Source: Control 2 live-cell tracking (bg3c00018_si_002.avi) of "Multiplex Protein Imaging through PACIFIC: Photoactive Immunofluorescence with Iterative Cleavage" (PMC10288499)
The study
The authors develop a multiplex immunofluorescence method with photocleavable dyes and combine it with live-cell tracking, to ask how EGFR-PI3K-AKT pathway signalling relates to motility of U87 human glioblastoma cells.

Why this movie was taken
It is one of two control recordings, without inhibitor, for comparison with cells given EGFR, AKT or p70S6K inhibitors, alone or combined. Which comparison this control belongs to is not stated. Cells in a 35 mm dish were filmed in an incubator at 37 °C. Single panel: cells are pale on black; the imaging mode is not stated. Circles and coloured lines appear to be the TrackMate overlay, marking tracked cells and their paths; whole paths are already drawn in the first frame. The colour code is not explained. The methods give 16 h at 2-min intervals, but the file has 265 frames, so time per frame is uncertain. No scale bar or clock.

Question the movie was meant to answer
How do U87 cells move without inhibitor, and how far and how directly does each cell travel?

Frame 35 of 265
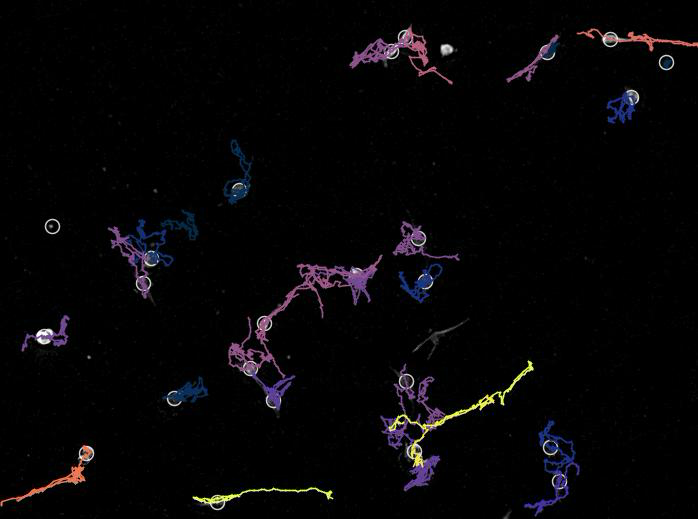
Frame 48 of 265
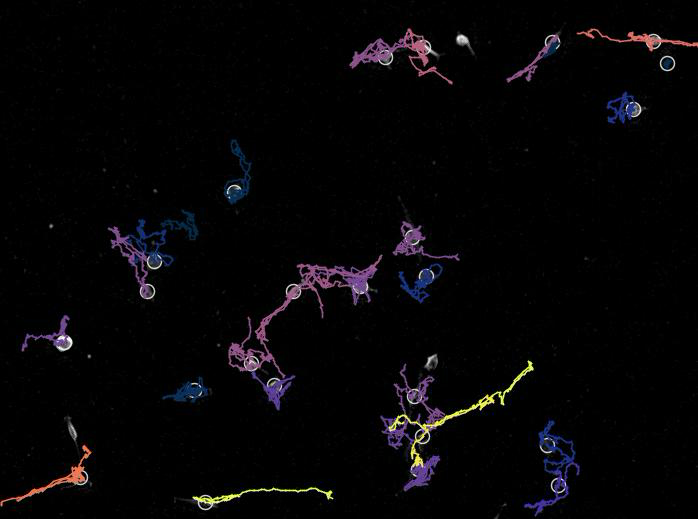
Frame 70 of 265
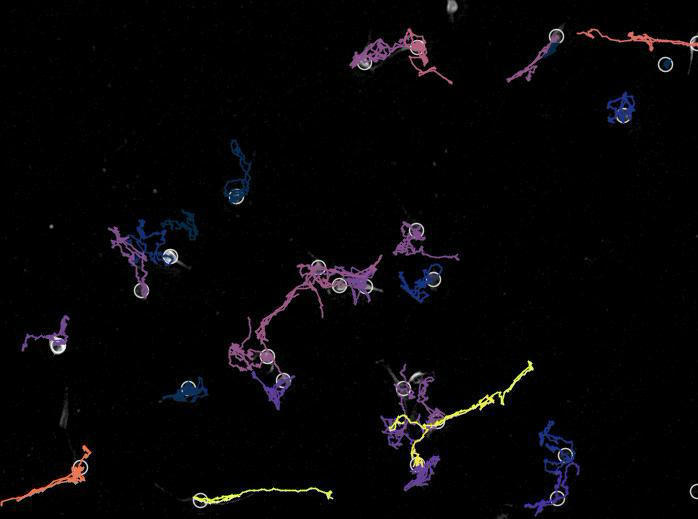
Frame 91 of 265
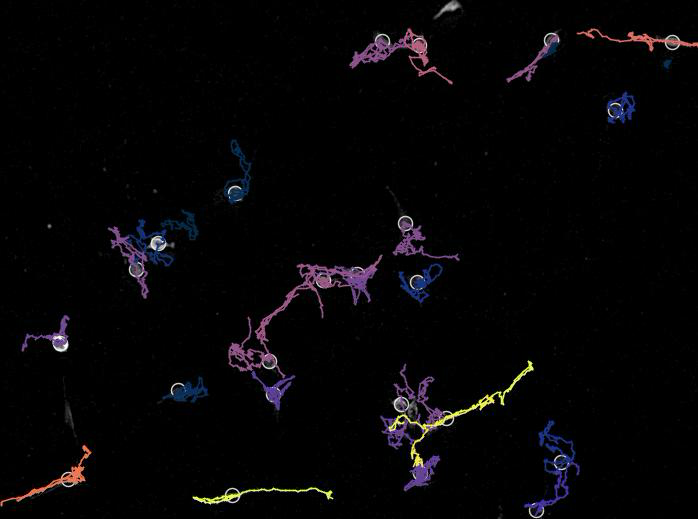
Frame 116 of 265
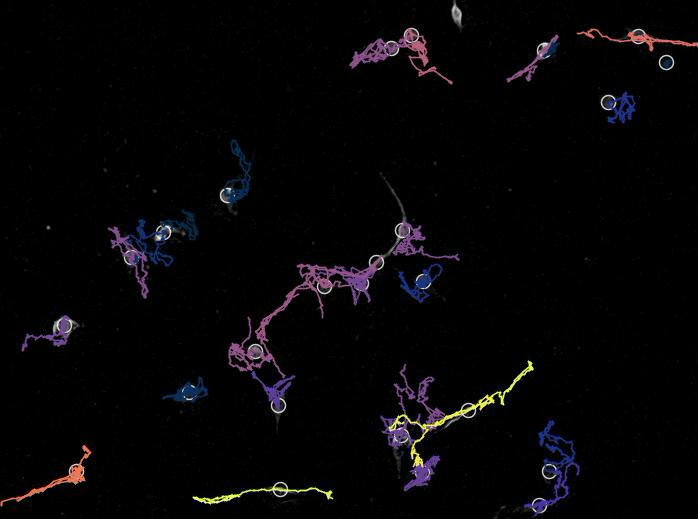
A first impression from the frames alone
One route is travelled out, back and out again after a gap of over a hundred frames. Seen: a cell leaves the tangle and runs up this route to the central cluster (about 31-53). The route then stays empty until a cell from the cluster runs down it (about 166-196), and a cell moves back up late (about 247-265). The paths nearly coincide although open dish lies on both sides. The lower-left cell and the straight-path cell also retrace their routes. Established: confined epithelial cells can leave matrix footprints that bias later movement. Inference: U87 cells may condition the floor and reuse their own or another cell's trail. Two alternatives are a scratch or fibre on the dish, or polarity flips along a fixed body axis. The cluster holds several cells, so the returning cell may not be the one that came up.

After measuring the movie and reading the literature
A second glioma cell retraces another's route
In one film, one brain-tumour cell crawled up a curved route and, over a hundred frames later, one other cell came down almost the same line and partly back up, but this single case does not show that the cell was following a trail.

The deciding tests could not be run: there is no overlay-free film, no staining and no replating. The general test that could be run does not support cells following each other's trails.

What is seen is one route used three times by two cells. Cell A climbs from the lower left to the central cluster in frames 27-53. The route is then free of rings for about 107 frames. Cell B comes down it in frames 161-194, waits about 40 frames near its lower end and goes back up in frames 233-265. On the shared part the passes lie a median of 1.3-1.8 px apart, against a 14 px ring. One fixed speck moved 1 px or less up to frame 232, so drift does not explain this.

The first reader left open whether the returning cell was the one that came up. It was not. In frames 77-88 A, with a thin tail to the upper left, passes to the right above B, which stays put. B had come out of the right-hand cluster at frames 64-68 and is tracked singly until it leaves. So the downward pass is one cell on another's path, while the last pass is the same cell turning round. B never enters the tangle.

I compared overlap with two nulls: random exit directions, and real segments turned to the same starting direction. B's reversal is ordinary once its heading is given (17.5% do as well), though not against random directions (about 2%). Its downward pass is unusual under both (1.7% and 0.3%), but was chosen after being seen. Over six films, 12 encounters with another cell's path give an excess over heading-matched motion of 0.08 (-0.07 to 0.21); both kinds of reuse beat random directions, and 12 self-encounters give a small heading-matched excess (0.115, 0.03 to 0.23). Encounters are few and not independent. The five other films gave 4 other-cell cases, so their silence means little. Of 4 tracked departures from the upper junction, 1 took the route.

Mean images show no scratch or leftover process beside the route, but the overlay covers the line itself, so neither can be excluded.

The paper's passages and Figure 5 report only confinement ratio and trajectory pictures. The nearest opened result is trail following between breast cancer cells; footprint memory is known in epithelial cells. U87 cells oscillate on imposed lines (abstract). Persistent bipolar motion plus a chance exit is most likely; trail reading by a second glioma cell remains possible in this one case.

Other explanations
1. Footprint or trail left by A and read by B (about 22%). For: different cells, gap of about 107 frames, B turns onto A's line; small positive self excess. Against: pooled other-cell excess over heading-matched motion includes zero (n=12); of 4 tracked departures from the upper junction only 1 (B) took the route, two went east along the cluster and one at 73 degrees (roughly south), and a fifth, unringed cell left to the upper left. No deposit was seen, but this is not a test because the overlay hides the route.
2. Scratch, fibre or texture on the dish (about 12%). For: it would guide any cell, and other routes in this film are straight. Against: no line extends past the route in the mean image. Weak, for the same overlay reason and because dim signal is clipped to black.
3. A thin process left stretched along the route during the gap (about 5%). Against: nothing visible beside the route in mean images of frames 61-110 and 111-155; not excluded under the overlay.
4. Tracker swap or drift artefact (about 1%). The passes show cells inside the rings and drift is 1 px or less on the one usable speck.
5. The same cell returning: rejected. In frames 77-88 A (upper, thin tail to upper left) moves right while B (lower, thin process to lower left) stays, although the ring is briefly ambiguous at frames 80-81; B is then followed alone to its exit.

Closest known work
Nearest: PMC9091308 (opened by passages): MCF10CA breast cancer cells leave hyaluronan- and vesicle-rich trails that follower cells of the same type use, reduced when hyaluronan is removed. Same: one tumour cell on another's path. Differs: breast cells, 8 h films, a molecular test.
PMC8257581 (opened by passages): MDCK and Caco2, more weakly RPE1, leave long-lived footprints (fibronectin and laminin stained for MDCK) that shape later movement in 1D and 2D. Same: path retrieval. Differs: epithelial cells and a conditioned-substrate test; no U87 among the cell types it lists.
PMC10431708 (opened by passages): fibroblast membranous tracks, stable for days, guide cancer cells. Differs: fibroblast to cancer cell.
PMC3972233 (not opened, abstract only): U87 whole-cell oscillation on imposed fibronectin lines, a direct rival for passes 2-3.
Left as new: one U87 pair on a dish with no reported pattern, with the cause untested.

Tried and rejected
Identifying tracks by overlay colour: thin lines could not be separated because colour is blurred (which also ended in an error after printing most values). Same cell returning: rejected. Stage drift: rejected on one usable speck. Visible scratch or residual process: none seen, but the overlay hides the route. First ring detector missed rings over dense tracks and was replaced. First scan of other movies gave no output and was redone. B emerges at frames 64-68 when one ringed compact object becomes two rings; division or two touching cells, not decided. The lower-left, straight-path and yellow-route cells were pooled in a check but not tested one by one.

